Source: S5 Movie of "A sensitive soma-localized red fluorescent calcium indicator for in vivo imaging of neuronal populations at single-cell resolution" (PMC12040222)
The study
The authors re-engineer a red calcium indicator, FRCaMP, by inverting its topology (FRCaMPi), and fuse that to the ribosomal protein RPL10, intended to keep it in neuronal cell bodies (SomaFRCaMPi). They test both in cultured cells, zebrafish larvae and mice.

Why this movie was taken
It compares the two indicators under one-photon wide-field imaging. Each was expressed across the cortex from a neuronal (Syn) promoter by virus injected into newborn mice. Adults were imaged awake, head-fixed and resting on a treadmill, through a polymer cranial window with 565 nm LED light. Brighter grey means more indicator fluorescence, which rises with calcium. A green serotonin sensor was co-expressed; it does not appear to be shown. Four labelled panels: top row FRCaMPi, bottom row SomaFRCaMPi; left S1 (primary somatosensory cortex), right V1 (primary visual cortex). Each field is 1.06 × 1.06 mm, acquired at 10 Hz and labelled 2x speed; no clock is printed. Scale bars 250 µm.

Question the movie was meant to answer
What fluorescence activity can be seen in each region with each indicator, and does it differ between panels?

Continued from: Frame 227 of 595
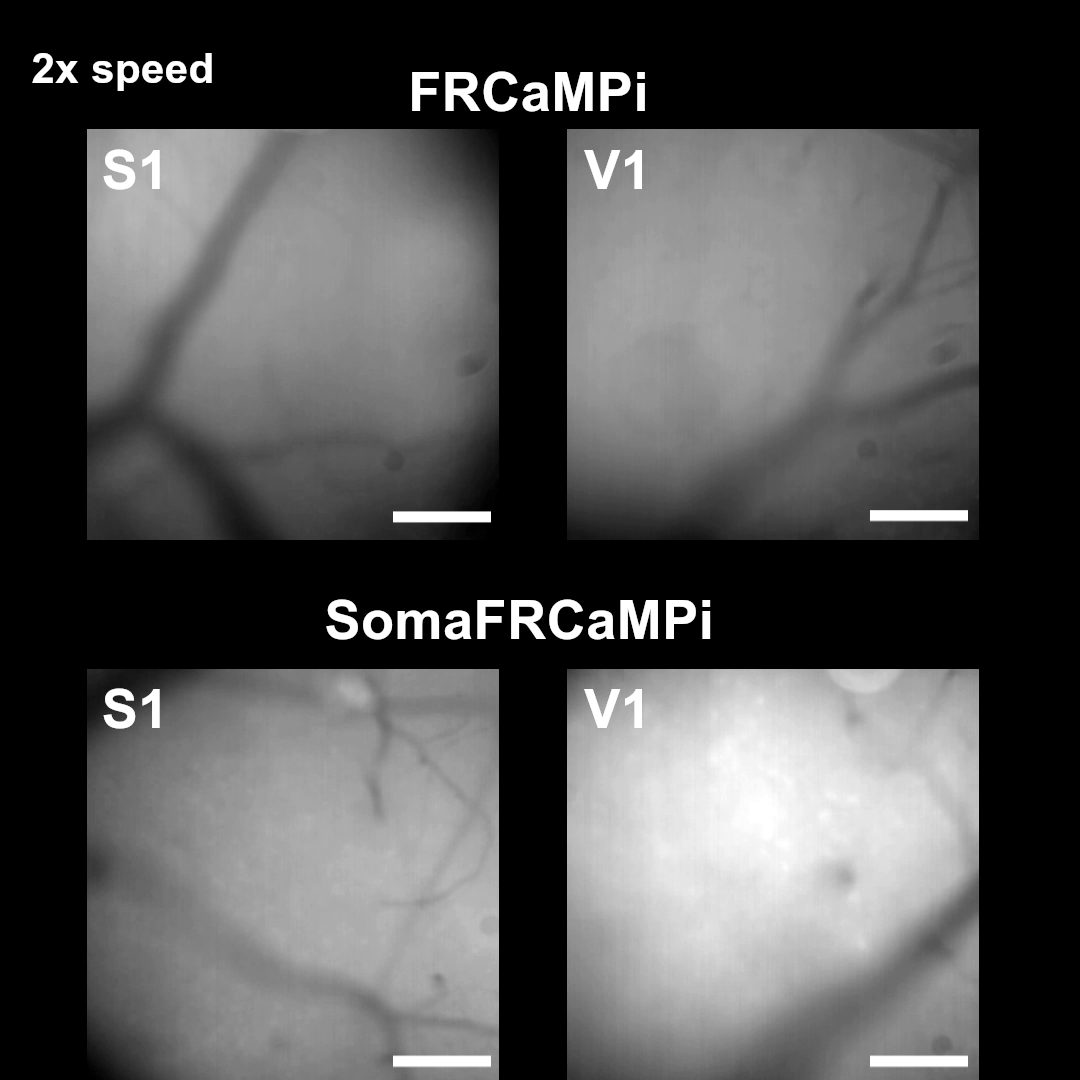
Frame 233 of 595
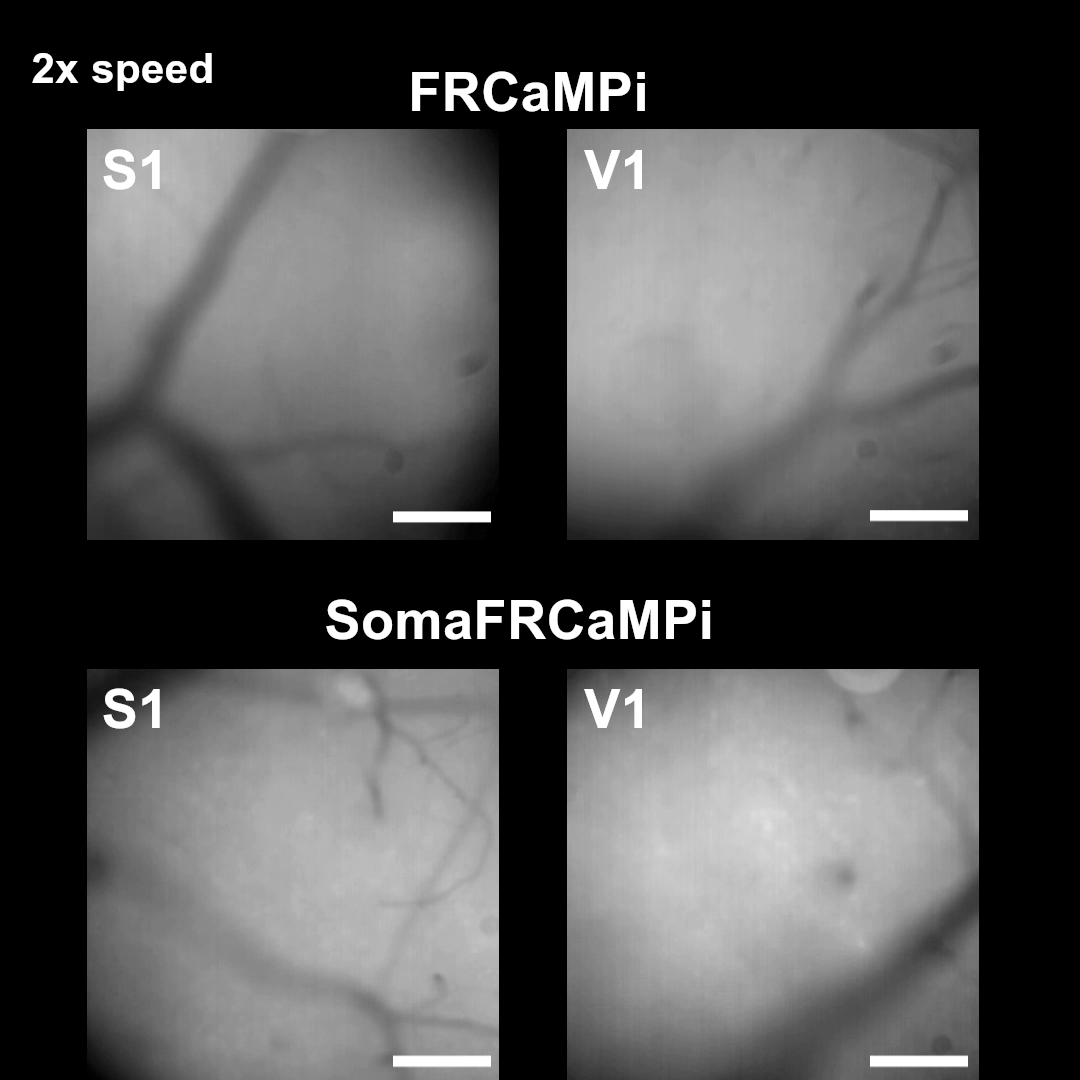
Neurons in the SomaFRCaMPi V1 field pass the peak of this bout and quieten together. Pooled calcium climbs for about another 0.1 s (taking distinct exposures as 0.1 s apart), saturating the middle of the field, then falls steadily over roughly 0.3 s and is still falling at the last exposure. Spiking has probably dropped across the population, so extrusion and buffering overtake calcium entry.

As the glow clears, a few central somata become visible again, and the one beside the large vessel remains distinct, while the group above the dark spot loses contrast. Pooled signal therefore masks cells at the peak, and individual cells still differ in firing or clearance.

FRCaMPi V1 now brightens diffusely by about 15% and stays brighter, consistent with pooled neuropil activity without a resolved soma, though blood volume could contribute. FRCaMPi S1 barely changes. SomaFRCaMPi S1 brightens slightly, with only faint mottling.

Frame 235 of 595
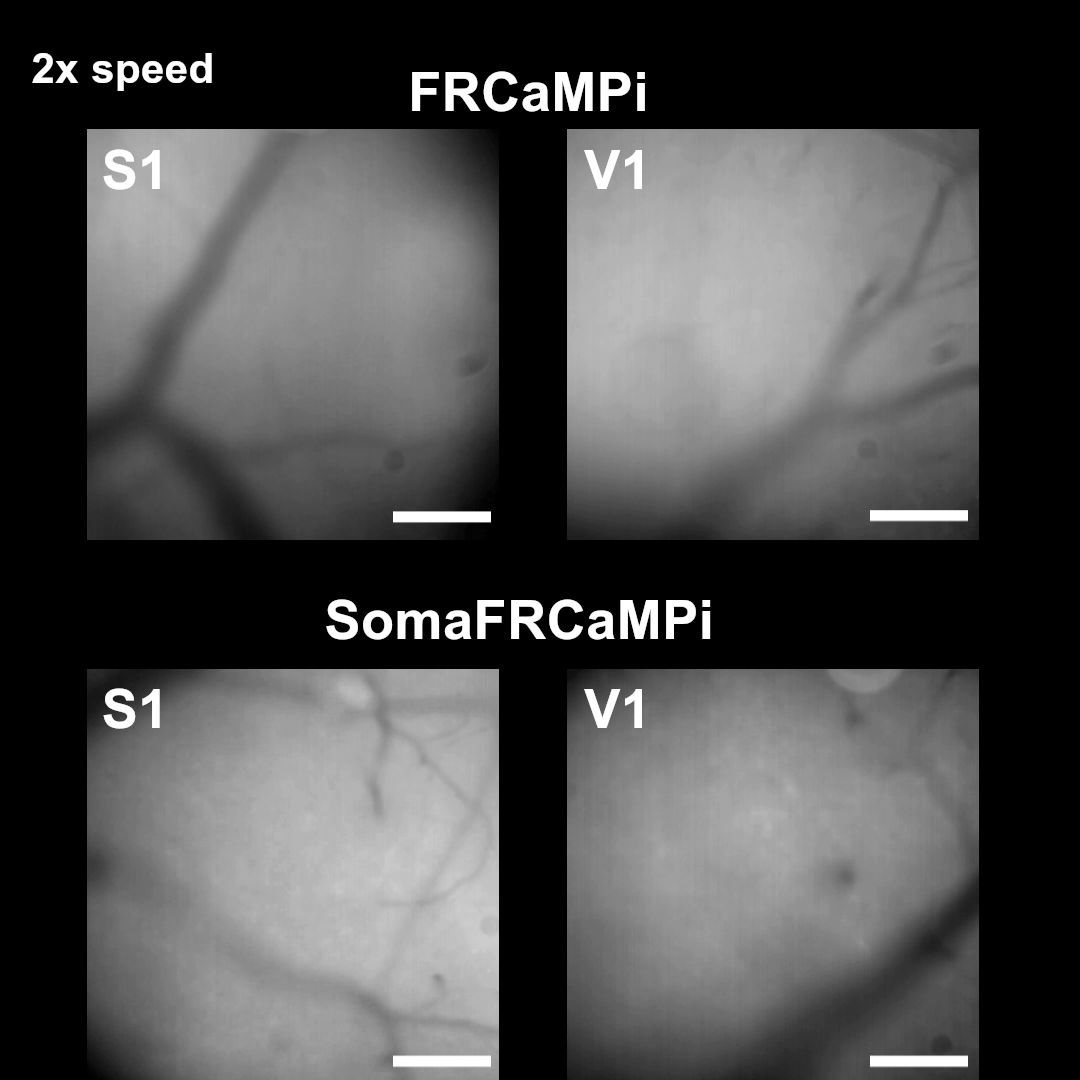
Neurons in the SomaFRCaMPi V1 field finish leaving the bout, and the pooled calcium signal continues its fall to near its pre-bout level over 0.2 s. Most of the fall comes between two successive exposures, 0.1 s apart, and is followed by a smaller decline. Population spiking has probably dropped sharply, leaving pumps and buffers to clear calcium. So steep a step is fast for clearance alone, because single somata here lose only about a tenth of their signal in the first 0.1 s after their peak. The unlabelled large vessel darkens too, so much of what is lost is scattered or out-of-focus light; stray light could also contribute.

Somata fade along with the glow: the one beside the large vessel loses most of its contrast, while a few in the middle stay faintly visible, perhaps from later firing or slower clearance.

SomaFRCaMPi S1 brightens slightly and diffusely without newly distinct cells. FRCaMPi V1 holds its raised brightness, S1 dims marginally, and neither resolves a soma.

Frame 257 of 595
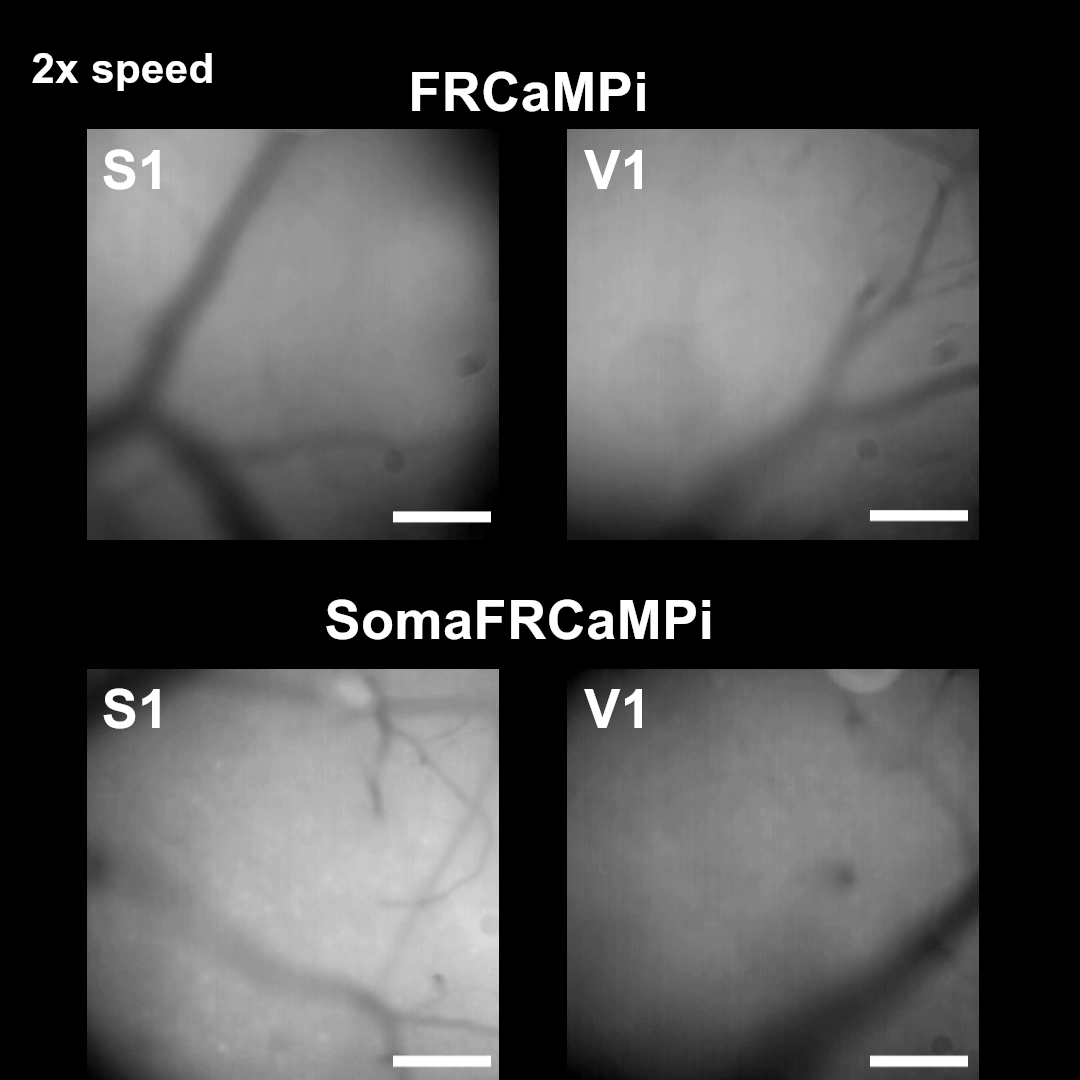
Neurons in the SomaFRCaMPi V1 field settle into quiet over about 1.5 s (taking distinct exposures as 0.1 s apart), but not in one smooth decay. The glow recovers by a few per cent in the first 0.3 s, and a few central somata stay faintly visible through it. Some firing there therefore probably continued after the main bout. These somata then merge into the background and the glow holds for about a second, before dropping sharply in the last 0.4 s to its lowest level so far. Hardly any somata are left to fade by then, so this final drop says little about cellular calcium; out-of-focus activity ending, increased blood absorption or stray light could contribute.

SomaFRCaMPi S1 moves the other way: its tissue brightens diffusely and several small, cell-sized points become clearer, including some beyond the large vessel. A modest rise in local activity is likely, without a V1-like surge. FRCaMPi V1 dims by about 10%, losing its raised glow, and S1 barely changes; neither resolves a soma.

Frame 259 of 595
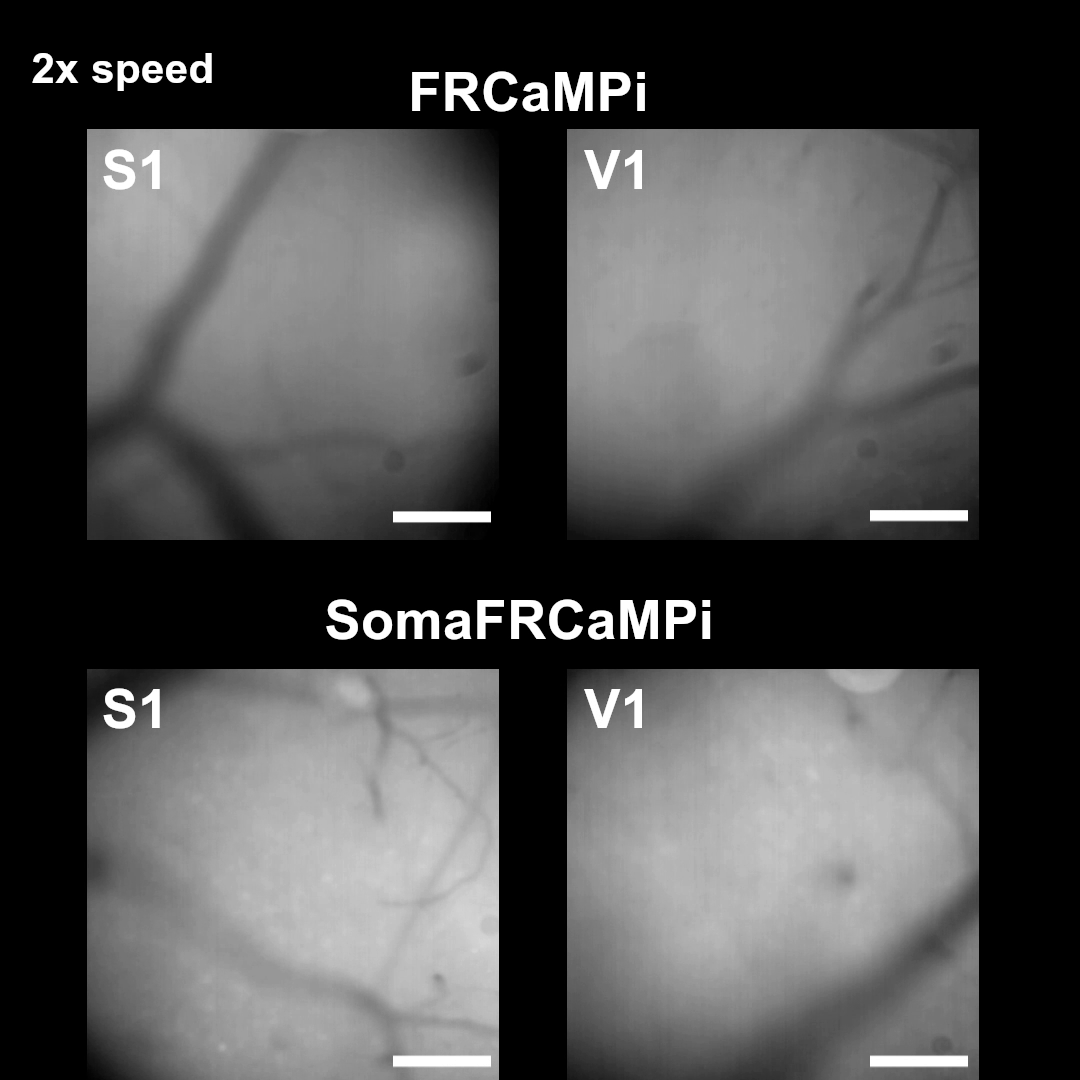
Neurons in the SomaFRCaMPi V1 field break the brief quiet with another near-synchronous rise in activity. Most of the brightening comes in the first 0.1 s and a smaller increase follows (taking distinct exposures as 0.1 s apart), so calcium entry from a shared burst of spiking probably outpaces clearance.

A small group of somata well above the dark spot, barely visible before, stands out and stays bright. That group was also active in earlier bouts, so some of the same cells seem to be readily re-engaged. Elsewhere the signal is mainly diffuse, suggesting that many deeper or out-of-focus cells and residual neuropil contribute. The unlabelled large vessel lightens too, so scattered light adds to the glow. A brighter lamp is less likely, because the outline of the pale disc at the field edge barely strengthens, and it would not pick out those somata.

SomaFRCaMPi S1 dims by about 1% but keeps its few points. FRCaMPi V1 dims by about 6% and S1 slightly, without resolved somata.

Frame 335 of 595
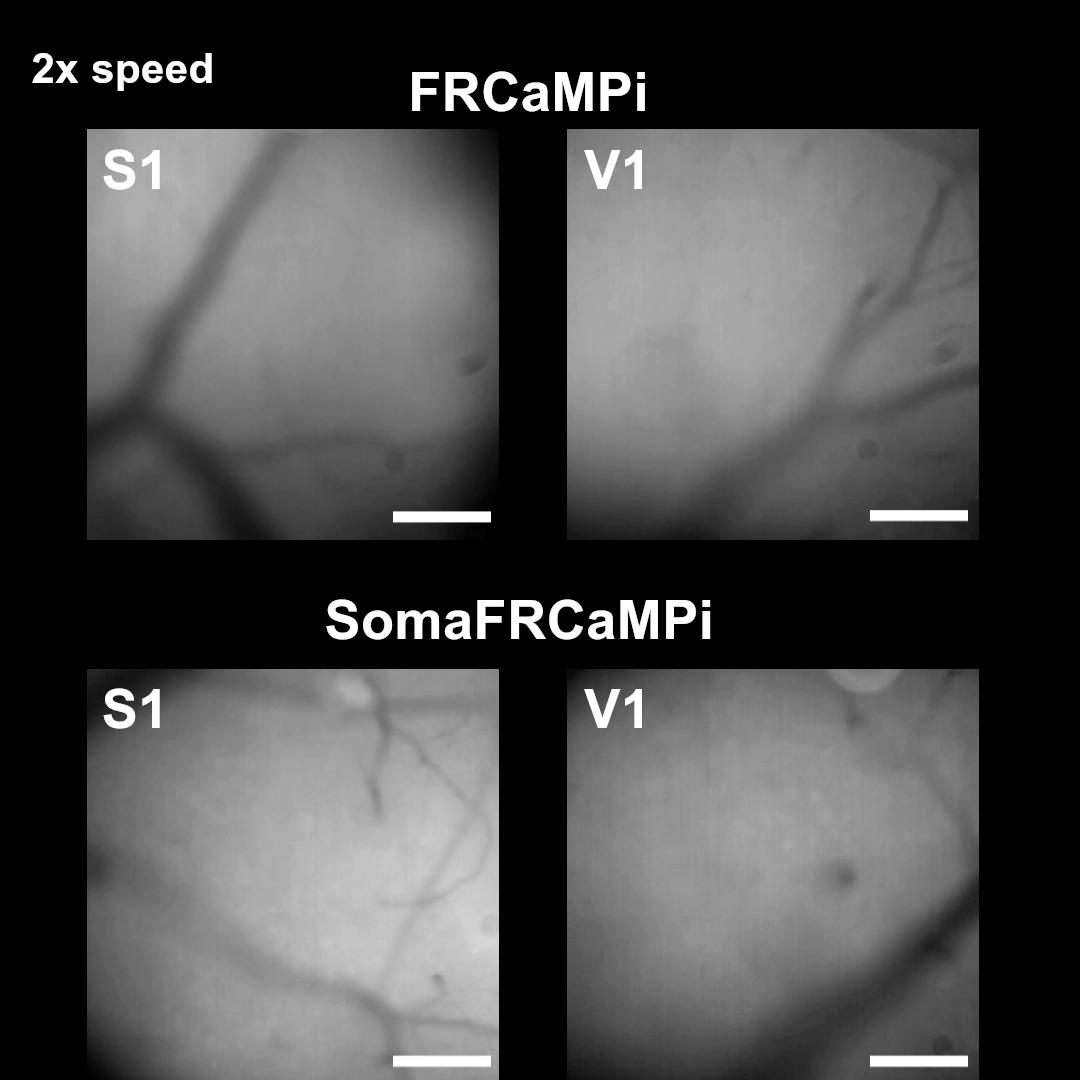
Neurons in the SomaFRCaMPi V1 field drop out of the shared burst into about 5 s of sparser, more local activity (taking distinct exposures as 0.1 s apart). The pooled glow falls over roughly the first 1.5 s and stays low, probably because fewer cells spike together and clearance outpaces calcium entry.

Individual cells still take turns. Somata well above the dark spot remain visible as the glow first falls, then a single soma nearer the spot stands out against a dim field. The field is almost featureless before a few central somata reappear. In the last second two bright cells and a few weaker ones stand out with only a slight diffuse rise, then fade. With little pooled glow, even weak local firing can be resolved, and changing membership argues against fixed differences in expression.

SomaFRCaMPi S1 has events of its own while V1 is quietening. Its tissue surges by about 15% in the first 0.5 s with scattered cells standing out, then falls back. About 3.5 s in, a different group lights up on the side away from the branching vessels, strongest in one bright soma, and fades to a few points. S1 thus fires in brief local groups. The FRCaMPi fields fluctuate diffusely by up to about 10%; neither resolves a soma.

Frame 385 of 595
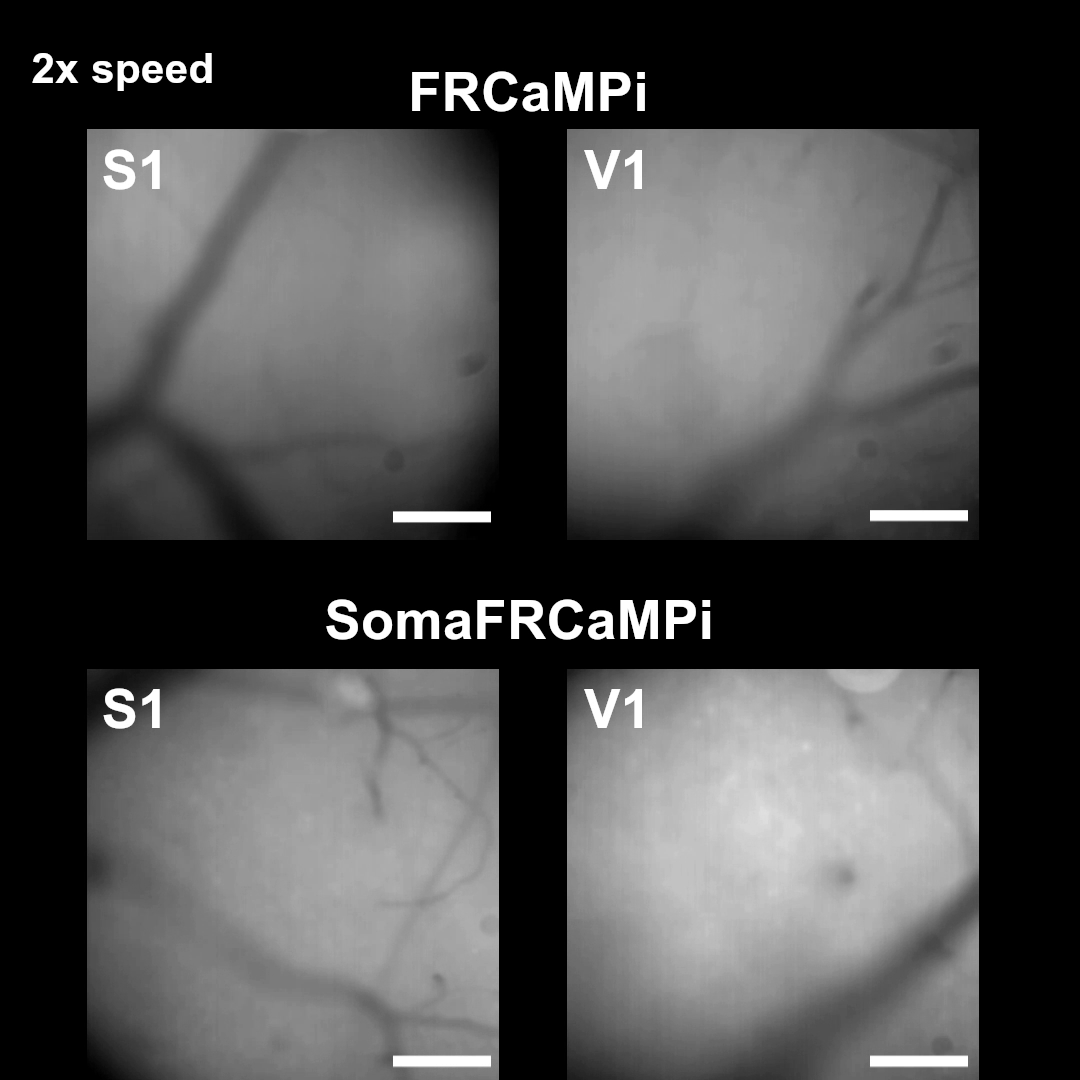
Neurons in the SomaFRCaMPi V1 field build into another shared bout in stages over roughly 1.7 s (taking distinct exposures as 0.1 s apart), rather than surging within a fraction of a second. After about 1.5 s of near quiet with one or two cells well above the dark spot, neighbours join them and the glow swells modestly. It eases, then a wider scatter of cells stands out and the glow climbs over the last 0.9 s.

The glow becomes strongest in the middle of the field, where earlier large bouts were also bright. Recurrent excitation or rising shared input probably recruits more cells, including out-of-focus ones; the early somata lead the glow but need not trigger it. Many lose contrast against that background, though a few toward the upper field remain distinct.

SomaFRCaMPi S1 fires first, at the very start of the interval: about a dozen cells brighten for some 0.3 s with a local glow around and beyond the branching vessels, while V1 is quiet. S1 then fades to few or no cells and ends dim, through lower pooled calcium or more blood absorption. Both FRCaMPi fields vary by up to about 10%, without resolved somata.

